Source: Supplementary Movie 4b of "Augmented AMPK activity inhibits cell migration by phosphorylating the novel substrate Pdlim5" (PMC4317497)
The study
The authors ask how activating the energy-sensing kinase AMPK affects cell migration and the actin cytoskeleton, and whether the actin-associated protein Pdlim5 is involved. They use a mouse vascular smooth muscle cell line in which endogenous Pdlim5 is depleted by siRNA and replaced with an EGFP-tagged version (wild type or mutant) delivered by adenovirus.

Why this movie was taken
It follows cells carrying EGFP-S177A-Pdlim5, in which serine 177 is replaced by alanine and cannot be phosphorylated, before and after addition of the AMPK activator AICAR (2 mM). The companion movie, 4a, shows the wild-type version. Single panel, greyscale: brightness reports EGFP-S177A-Pdlim5. Cells are on collagen-coated glass, imaged with a x60 oil objective, one image every 30 s. The caption gives a total of 60 min; the methods say 10 min before to 60 min after AICAR. The moment of AICAR addition is not marked in the frames shown, and there is no printed clock or scale bar. The image area sits at different positions within the black frame at the start and end.

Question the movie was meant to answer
Do the cell edge and the distribution of the EGFP signal change after AICAR in cells with this mutant Pdlim5, and if so, how?

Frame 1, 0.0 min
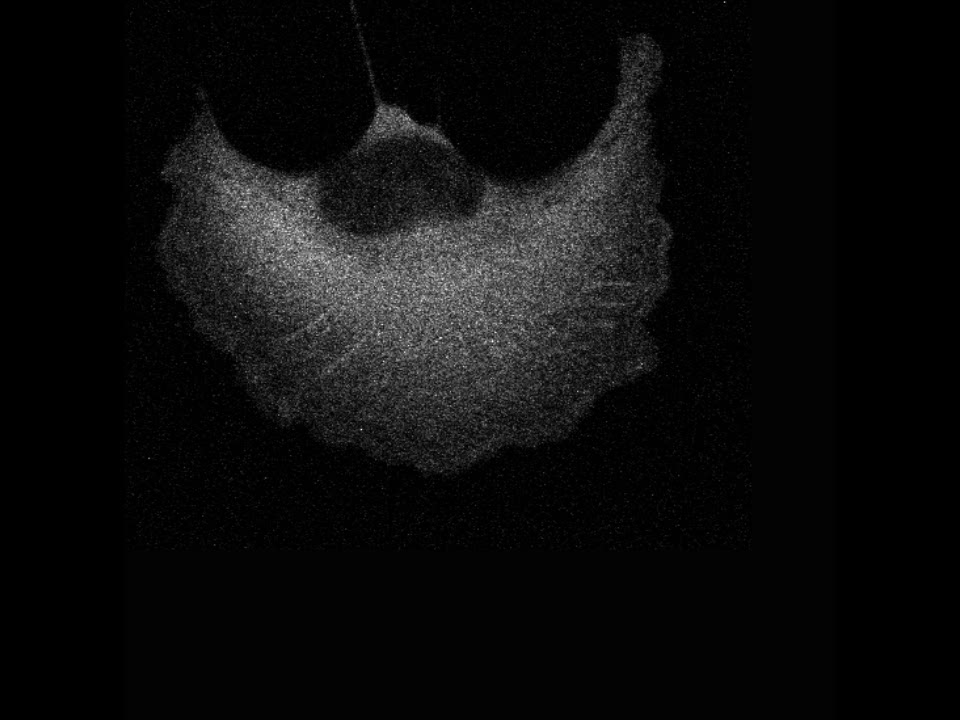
This vascular smooth muscle cell is polarised for crawling. It spreads a broad, thin lamella with a gently lobed convex front, while the nucleus sits against the concave rear, where a thin strand, probably a retraction fibre, still tethers it behind. In migrating cells generally, Rac-driven Arp2/3 actin assembly pushes the front forward, new adhesions grip the collagen, and actomyosin bundles pull the rear in. The smooth inward arcs between the rear attachment points fit such tension, though one frame cannot show movement.

Pdlim5 is a PDZ-LIM scaffold known from other work to bind α-actinin and so associate with actin bundles. Here EGFP-S177A-Pdlim5 is mostly diffuse through the cytoplasm and largely excluded from the nucleus. It is stronger around the nucleus than in the lamella, probably in part because the cell is thicker there. A few faint streaks in the lamella, running roughly toward the edge, are probably stress fibres carrying the mutant, and no continuous rim marks the front.

AICAR, converted inside cells to the AMP mimic ZMP, activates AMPK. Because this Pdlim5 cannot be phosphorylated at S177, the experiment asks whether the front and its actin bundles still reorganise when that site is blocked. This frame, presumably before the drug, is the baseline.

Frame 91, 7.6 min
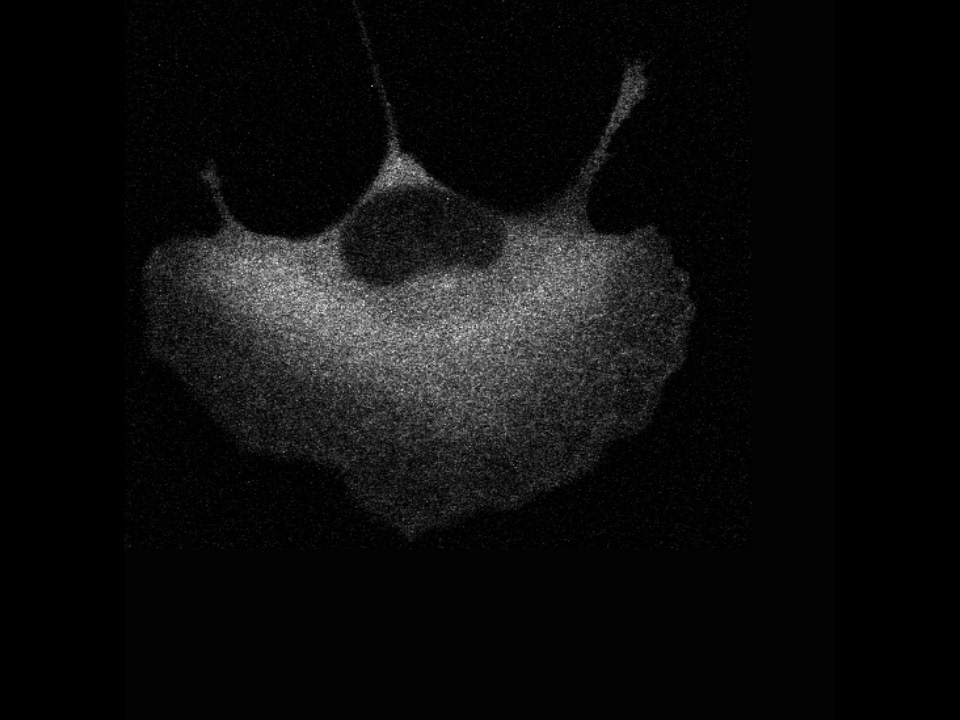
The cell is crawling steadily, front and body together, which confirms the polarity read from the first frame. The nucleus follows the advancing lamella, but the foremost lobe gains about 30% more ground, so protrusion runs slightly ahead of rear retraction and the lamella lengthens. Both sides of the lamella also spread outward, leaving the rear corners behind as narrow tails, the first by about 5 min and the other clearly by 7.6 min. The tail tips are drawn forward more slowly than the body or slide late, as expected where old adhesions resist actomyosin pull. The central strand still holds and the rear is stretched to a point behind the nucleus.

The EGFP-S177A-Pdlim5 streaks in the lamella fade over the first 4 to 6 min. Those bundles probably disassemble or lose the mutant as the cell moves over them. The lamella's diffuse signal dims over the same minutes, so a focus shift could contribute, besides the thinness of newly extended lamella. No lasting bundles replace the streaks. If the 10 min baseline applies, this is motility before AICAR.

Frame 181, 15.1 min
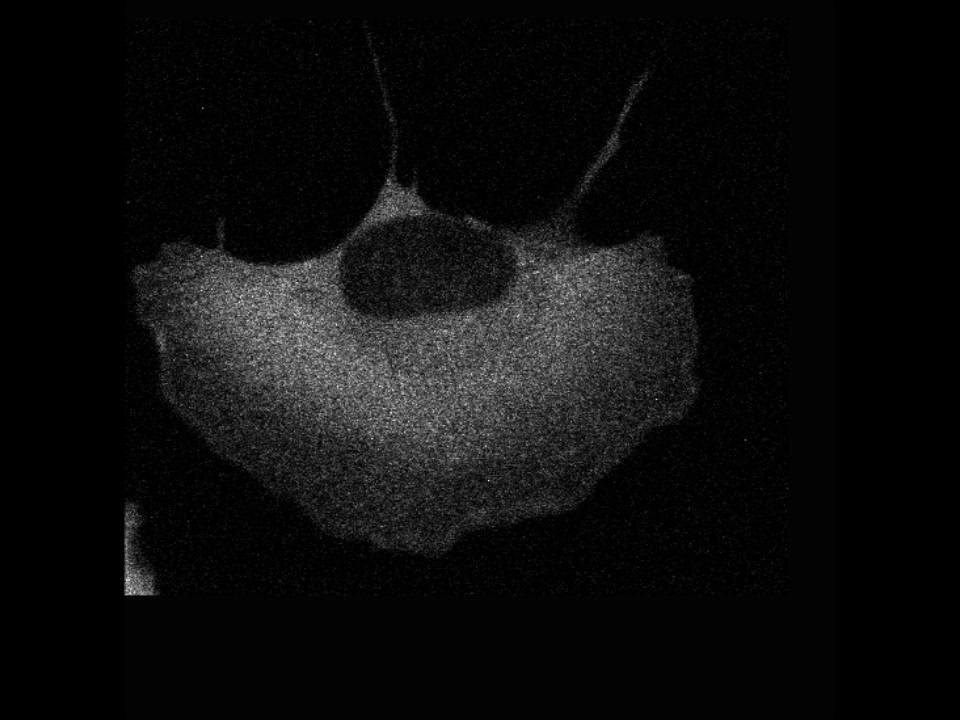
The cell keeps crawling with the same polarity, but its front now advances unevenly. The nucleus and rear move steadily forward, while from about 9 min the foremost lobe gains only about half that distance and the flanks on either side catch up, so a pointed front becomes broader. Protrusion has probably shifted along the margin rather than stopped. The lobe touches the limit of the imaged field from about 11 min until the field moves at 13 min, so a little of its advance may be hidden.

Behind, the shorter tail is drawn in to a stub. The longer one loses its swollen end around 12 min and thins to a strand, as if its cytoplasm drains forward while the far attachment holds. A small second spike is left beside the central strand, consistent with continuing rear retraction. The nucleus loses its front indentation and becomes a smooth oval, possibly because local cytoskeletal pressure eases.

The field shift at 13 min is probably a short break in recording, because the cell outline changes more there than in a normal step. EGFP-S177A-Pdlim5 seems to spread into the lamella in that same single step, which points to refocusing rather than redistribution. The lamella regains its starting relative brightness, yet the early streaks do not return, which favours a real loss of bundles or of the mutant from them. If AICAR went in near 10 min or at this break, the cell shows no clear arrest or actin reorganisation yet, though a few minutes may be too early for AMPK signalling to build.

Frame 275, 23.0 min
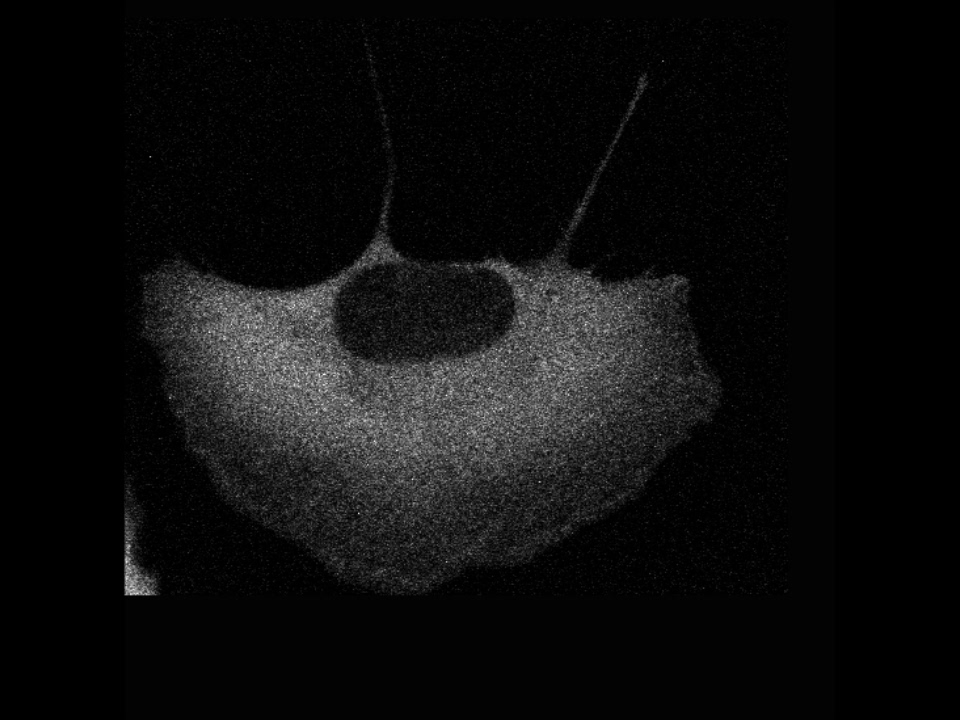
The cell recovers its forward protrusion and keeps migrating. The foremost lobe still lags until about 19 min, gaining roughly half as much ground as the nucleus, then keeps pace with it and reaches the limit of the imaged field by 23 min. The nucleus advances steadily throughout, so the front's slowdown was brief and local. One flank extends into a blunt point, while the opposite side margin hardly widens.

At the rear, the short stub is absorbed by about 18 min and the spike beside the central strand by about 20 min. The rear margin draws up against the nucleus, whose back flattens, possibly under actomyosin tension. The long tail becomes thin and straight with its tip fixed, and the central strand lengthens. Both probably hold by old adhesions while the body pulls away. Small new spikes mark the retracting rear corner.

EGFP-S177A-Pdlim5 stays diffuse, without new bundles or a lasting rim. If AICAR was added near 10 min or at the 13 min break, 10 to 13 min of exposure has not stopped migration, but this cell alone cannot show that the mutation explains it.

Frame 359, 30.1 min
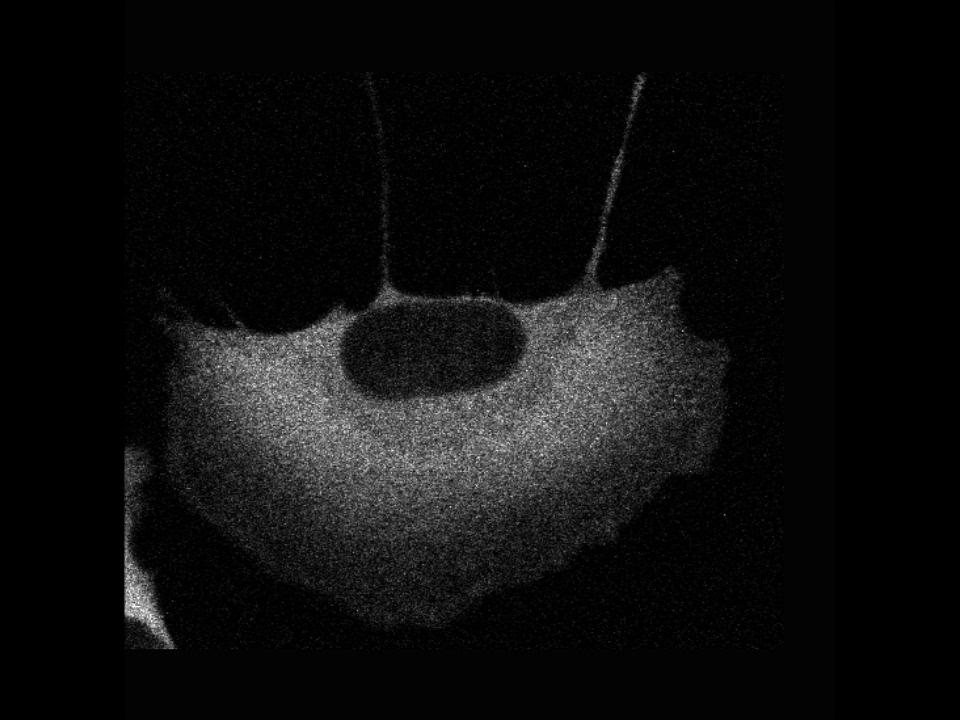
The cell continues to crawl with its front and body coupled: the foremost lobe and the nucleus advance by similar distances. The flanks remodel differently. On the tail side, the lamella broadens, while a concave notch forms between its leading part and the rear corner, probably tension between two adhesion sites. On the opposite side, the rear corner withdraws forward and inward, leaving fine retraction fibres.

The rear margin follows the nucleus, and the central strand's broad base shrinks and its kink straightens, as expected under pull. The long tail swings more upright because its base slides along the rear. Its tip lies at or beyond the field limit from 23.5 min, but the far part still in view stays in place, consistent with an old adhesion that persists out of sight.

The imaged field shifts again at 23.5 min, probably with a short break in recording and a focus change, because the lamella dims in that single step. After it, the dim lamella ahead of the bright EGFP-S177A-Pdlim5 band widens a little more, perhaps by thinning or further focus drift. The mutant remains diffuse, with no convincing new bundles or lasting rim. If AICAR entered near 10 min or at either break so far, 7 to 20 min of exposure has not visibly halted protrusion or rear retraction.

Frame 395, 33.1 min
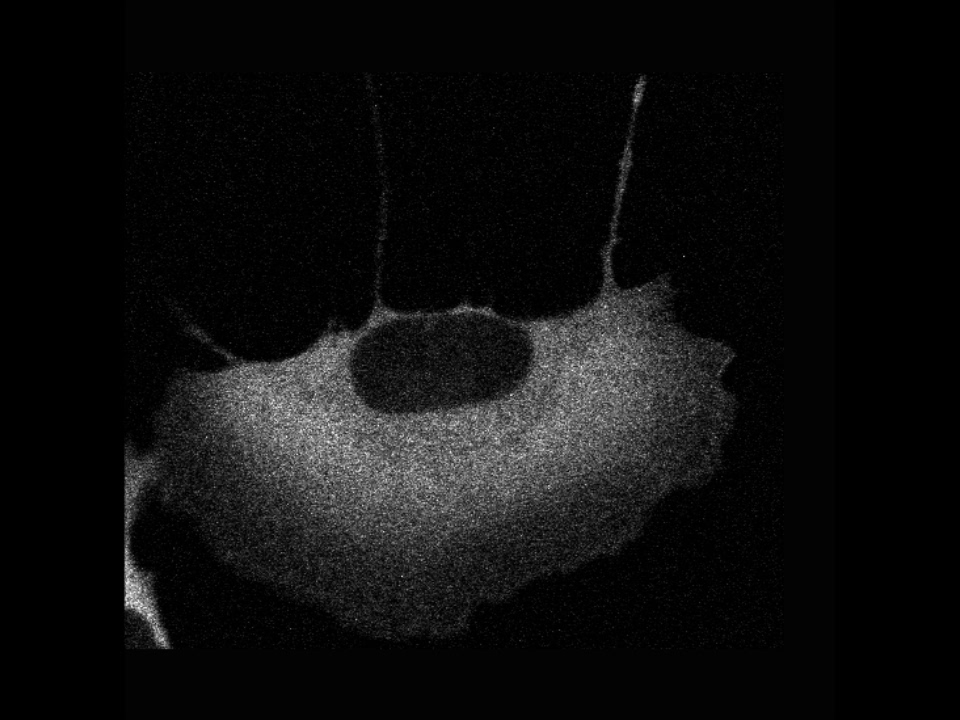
The cell keeps migrating at a coupled pace: the foremost lobe and the nucleus advance by similar distances in three minutes. The fastest change is at the rear corner opposite the long tail. The cell body pulls away from it faster than the nucleus moves, leaving a single oblique retraction fibre. Its old adhesions probably yield under actomyosin tension while one anchorage holds. Just ahead, the flank spreads sideways and comes close to, perhaps touches, the neighbouring cell, with no visible recoil yet.

On the tail side, the tail's base keeps sliding outward along the rear while its far visible part stays put. The rear corner becomes ragged and a small new notch appears in the side margin, suggesting local retraction between attachment points.

EGFP-S177A-Pdlim5 keeps the same spread through the cytoplasm, with the dim lamella ahead of it essentially unchanged. The mutant stays diffuse, without clear new bundles or rim. If addition was near 10 min, roughly 23 min of AICAR has not visibly stopped this cell; if at the 13 or 23.5 min breaks, about 20 or 10.

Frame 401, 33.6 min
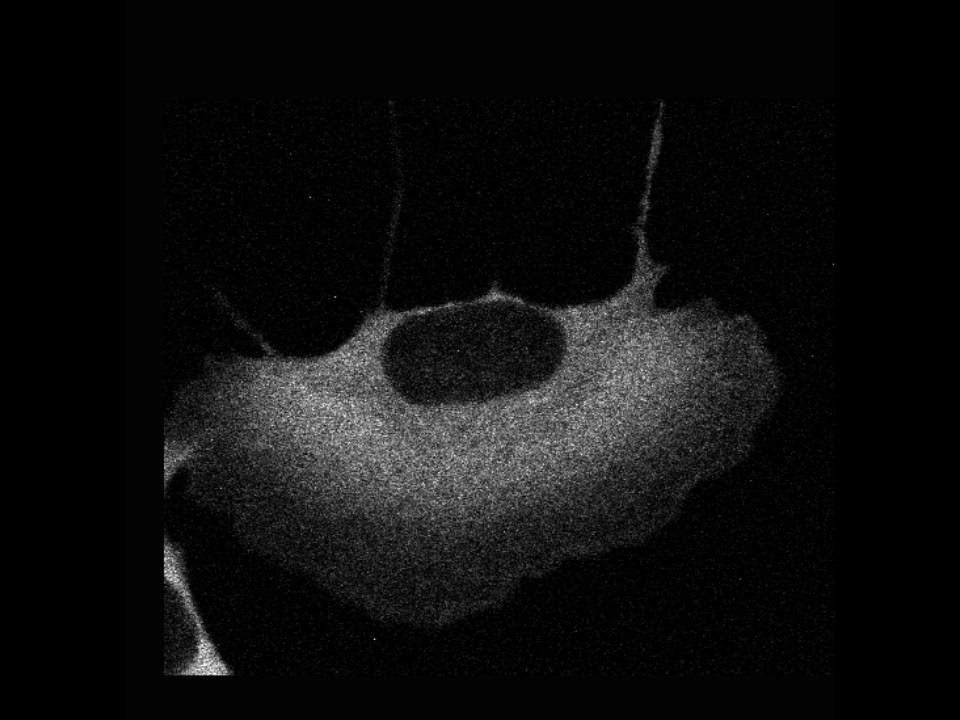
The cell keeps its crawling polarity, but its edges change more than one 30 s step should allow, given its earlier pace. On the tail side, the ragged, notched margin becomes a smooth, rounded lobe, suggesting that renewed actin protrusion has filled the gaps. The tail's base widens into a wedge with a new side spike, and the central strand's base slides along the rear away from the tail. The flank beside the neighbouring cell spreads along it, narrowing the gap between them without obvious recoil.

The imaged field and all the cells jump together here, more than at the shifts at 13 and 23.5 min, so recording was probably paused again and the dish or stage moved. The change in outline matches roughly 3 min of this cell's earlier remodelling. A pause of this kind could be when AICAR was added, but so could either earlier one, and a drug can be added without any pause.

The nucleus-to-front distance hardly changes. EGFP-S177A-Pdlim5 stays diffuse without a rim, apart from a short streak now running from the neighbour contact into the cytoplasm, probably a local actin bundle or folded membrane. The jump makes forward movement unreliable across this step.

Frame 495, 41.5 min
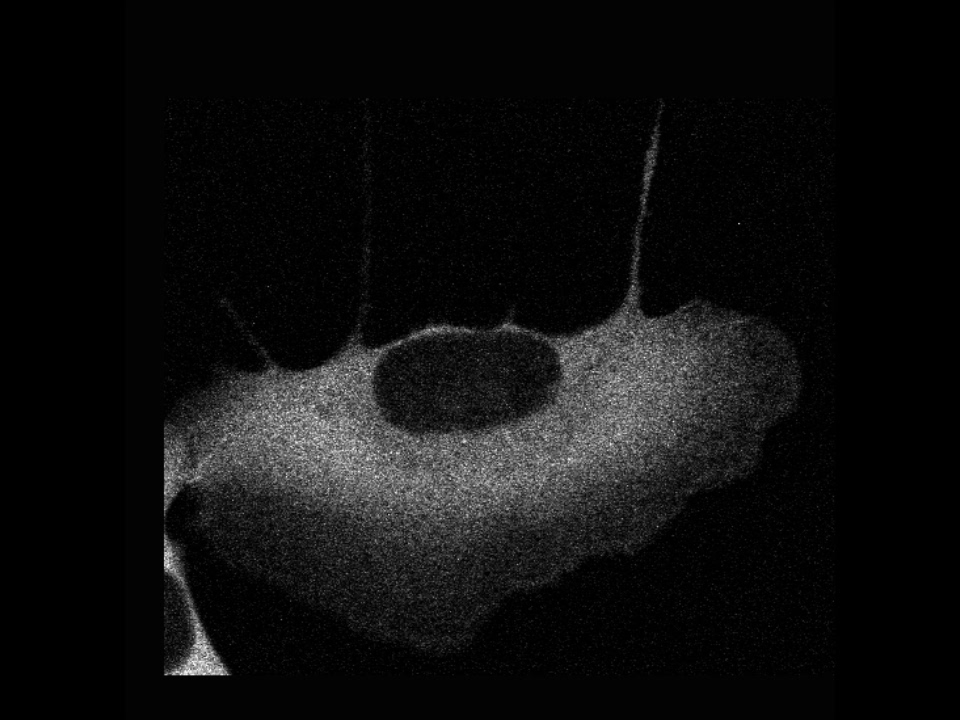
The cell keeps crawling after the jump in the imaged field, with front and body coupled: the foremost lobe and the nucleus advance by similar distances. Both are slower than before, however: the nucleus moves at about two thirds of its pace in the preceding ten minutes. Contact with the neighbour, resistance from old adhesions or the drug could each cause that. The tail-side flank also spreads outward, while the margin between it and the lobe becomes more scalloped, probably because protrusion is uneven between adhesion sites. On the other flank, the lamella extends along the neighbouring cell and seems to meet it at two places around a small gap, without obvious recoil.

Behind, the wedge and side spike at the tail's base are absorbed by about 39 min, leaving a taut tail. The central strand straightens and shifts sideways along its visible length, probably as its base slides along the rear under tension. The rear margin wraps the back of the nucleus as a thin rim.

EGFP-S177A-Pdlim5 remains diffuse through most of the cell, with no new stress fibres in the front and no rim. The short streak at the neighbour contact persists, so it is more than a flicker. If AICAR was added at the 33.6 min jump, about eight minutes of exposure has not stopped migration, though this is early.

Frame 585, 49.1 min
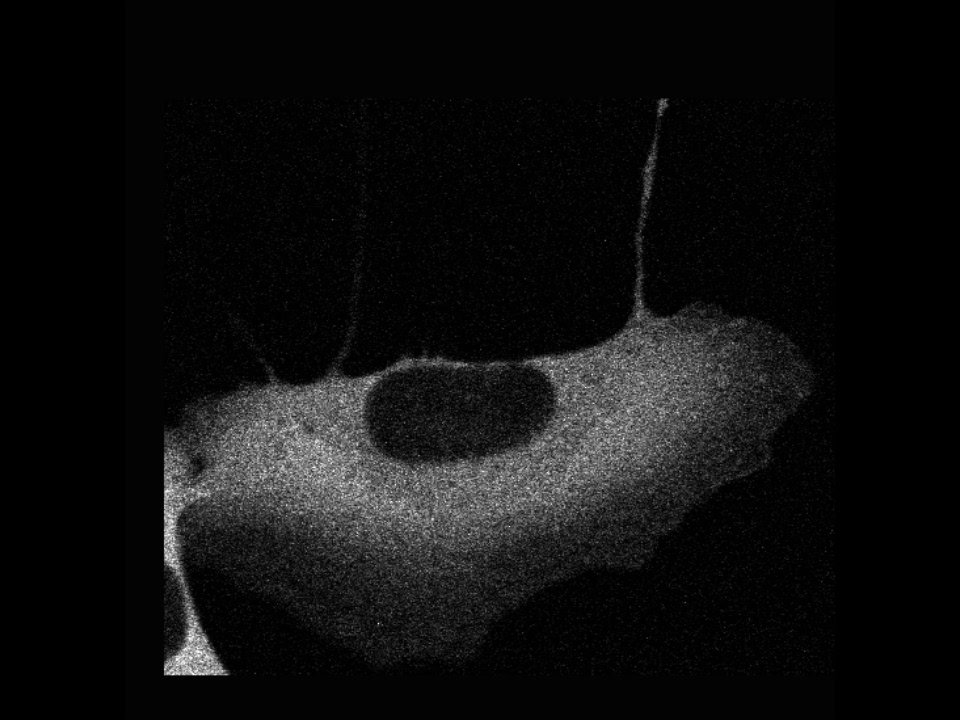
The cell keeps migrating, but its body now outpaces its front. The nucleus and rear move steadily forward while the foremost lobe gains less than half that distance, so the dim lamella ahead narrows. The margin nearest the neighbour barely advances, a smooth concave arc forms between the lobe and the scalloped side margin, and the tail-side flank still spreads slightly. Leading-edge protrusion has probably slowed while actomyosin contraction continues at the rear.

Against the neighbour, the lamella fills most of the gap by about 46 min. A small hole persists beside it, and the short streak of EGFP-S177A-Pdlim5 at the contact, present since the 33.6 min jump, becomes shorter and more clumped, perhaps a local actin bundle or folded membrane.

The central strand's base slides toward the oblique fibre, bending the strand. A swelling on the long tail enters the field, suggesting that its contents are being drawn cellward.

The mutant otherwise stays diffuse. If AICAR entered at the 33.6 min jump, this is about 15 min of exposure; the slowdown could be a response, but resembles the front's lag between about 9 and 19 min.

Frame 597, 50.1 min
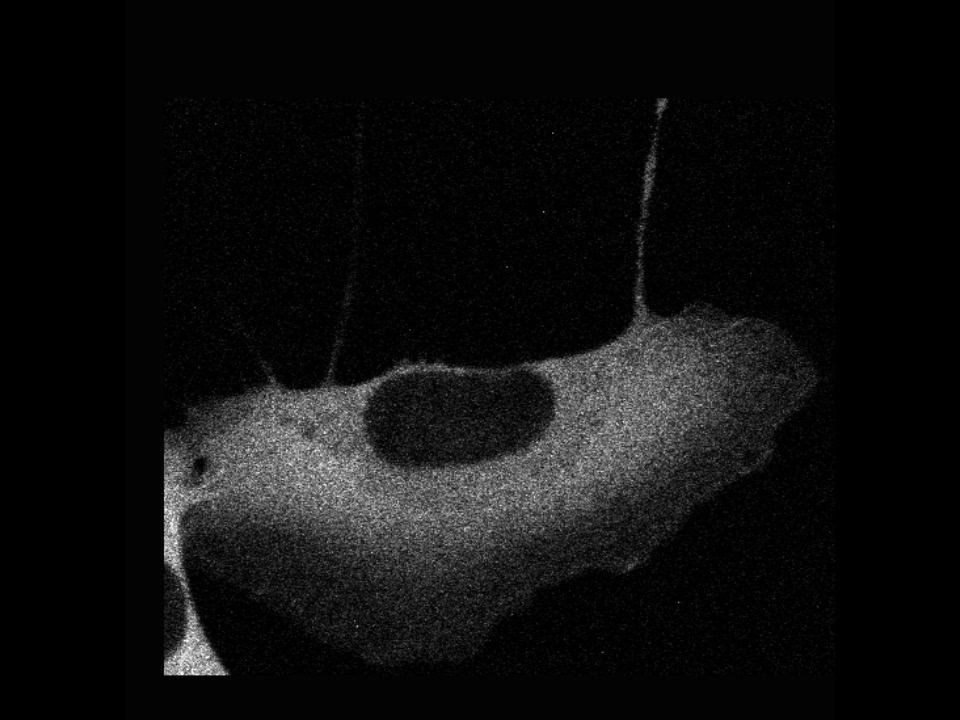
The cell keeps drawing its rear forward while its front makes only small, local gains, so the imbalance noted at 49 min continues. The nucleus advances slightly, but the rear margin between it and the neighbour moves farther. There the central strand's base slides a little more toward the oblique fibre and loses its bend, as expected if the strand takes up tension. The back of the nucleus dents slightly under the thin rear rim, consistent with local compression.

The foremost lobe's tip hardly moves, though its tail-side shoulder begins to fill the concave arc. The scalloped side margin shows thin, slightly brighter edges and folds, probably small ruffles where membrane lifts and thickens. The hole beside the neighbour becomes clearer rather than closing; a small focus change could contribute to both.

EGFP-S177A-Pdlim5 otherwise stays diffuse, with no new stress fibres or continuous rim. If AICAR entered at the 33.6 min jump, about 16 min of exposure leaves edge activity intact, but one minute cannot show whether the front's slowdown will last.

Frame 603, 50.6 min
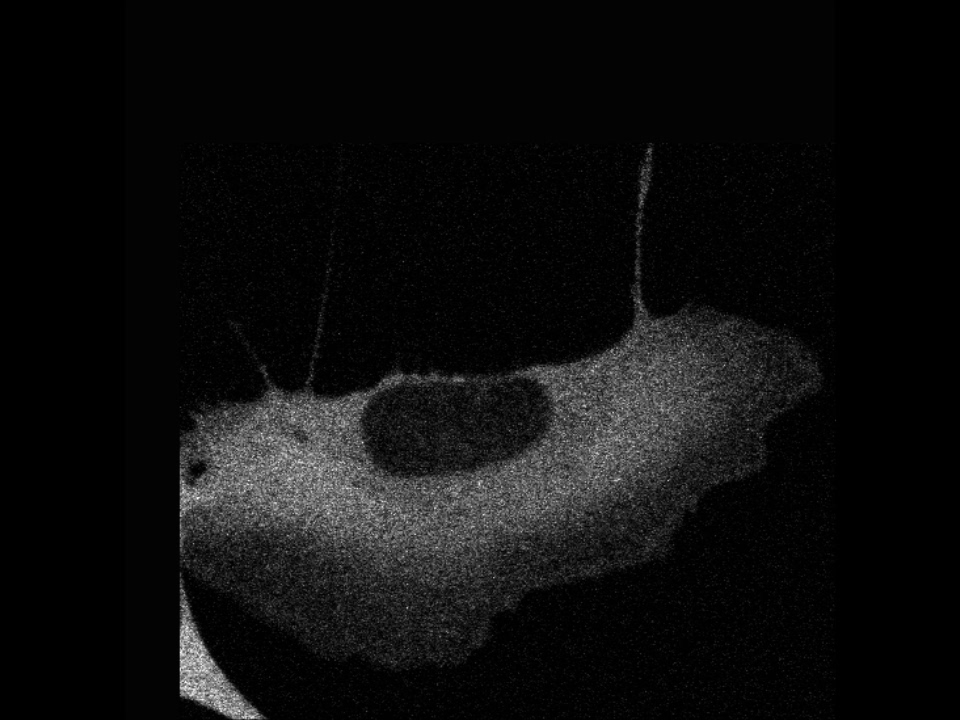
The cell is still crawling after another jump of the imaged field, the fourth, which again marks a probable pause in recording because its edges change as much as they normally do in about two minutes. On the tail side, the lamella fills in part of the concave arc beside the foremost lobe, replacing it with a straighter margin and a shallow notch. Actin-driven protrusion has probably resumed there, while the lobe's tip barely advances. The nucleus ends closer to the front and its rear dent flattens, with fine spikes along the thin rim behind it. The central strand's base slides farther toward the oblique fibre, consistent with continued rear contraction. The hole beside the neighbour persists.

EGFP-S177A-Pdlim5 seems to reach farther into the lamella, but the change comes in this single step while the signal around the nucleus dims, as at the 13 min break, so refocusing during the pause is the likely cause. The mutant stays diffuse, without clear new stress fibres.

With four such pauses, none can be singled out as AICAR addition, and the front's slowdown near 49 min may precede the drug or follow it.

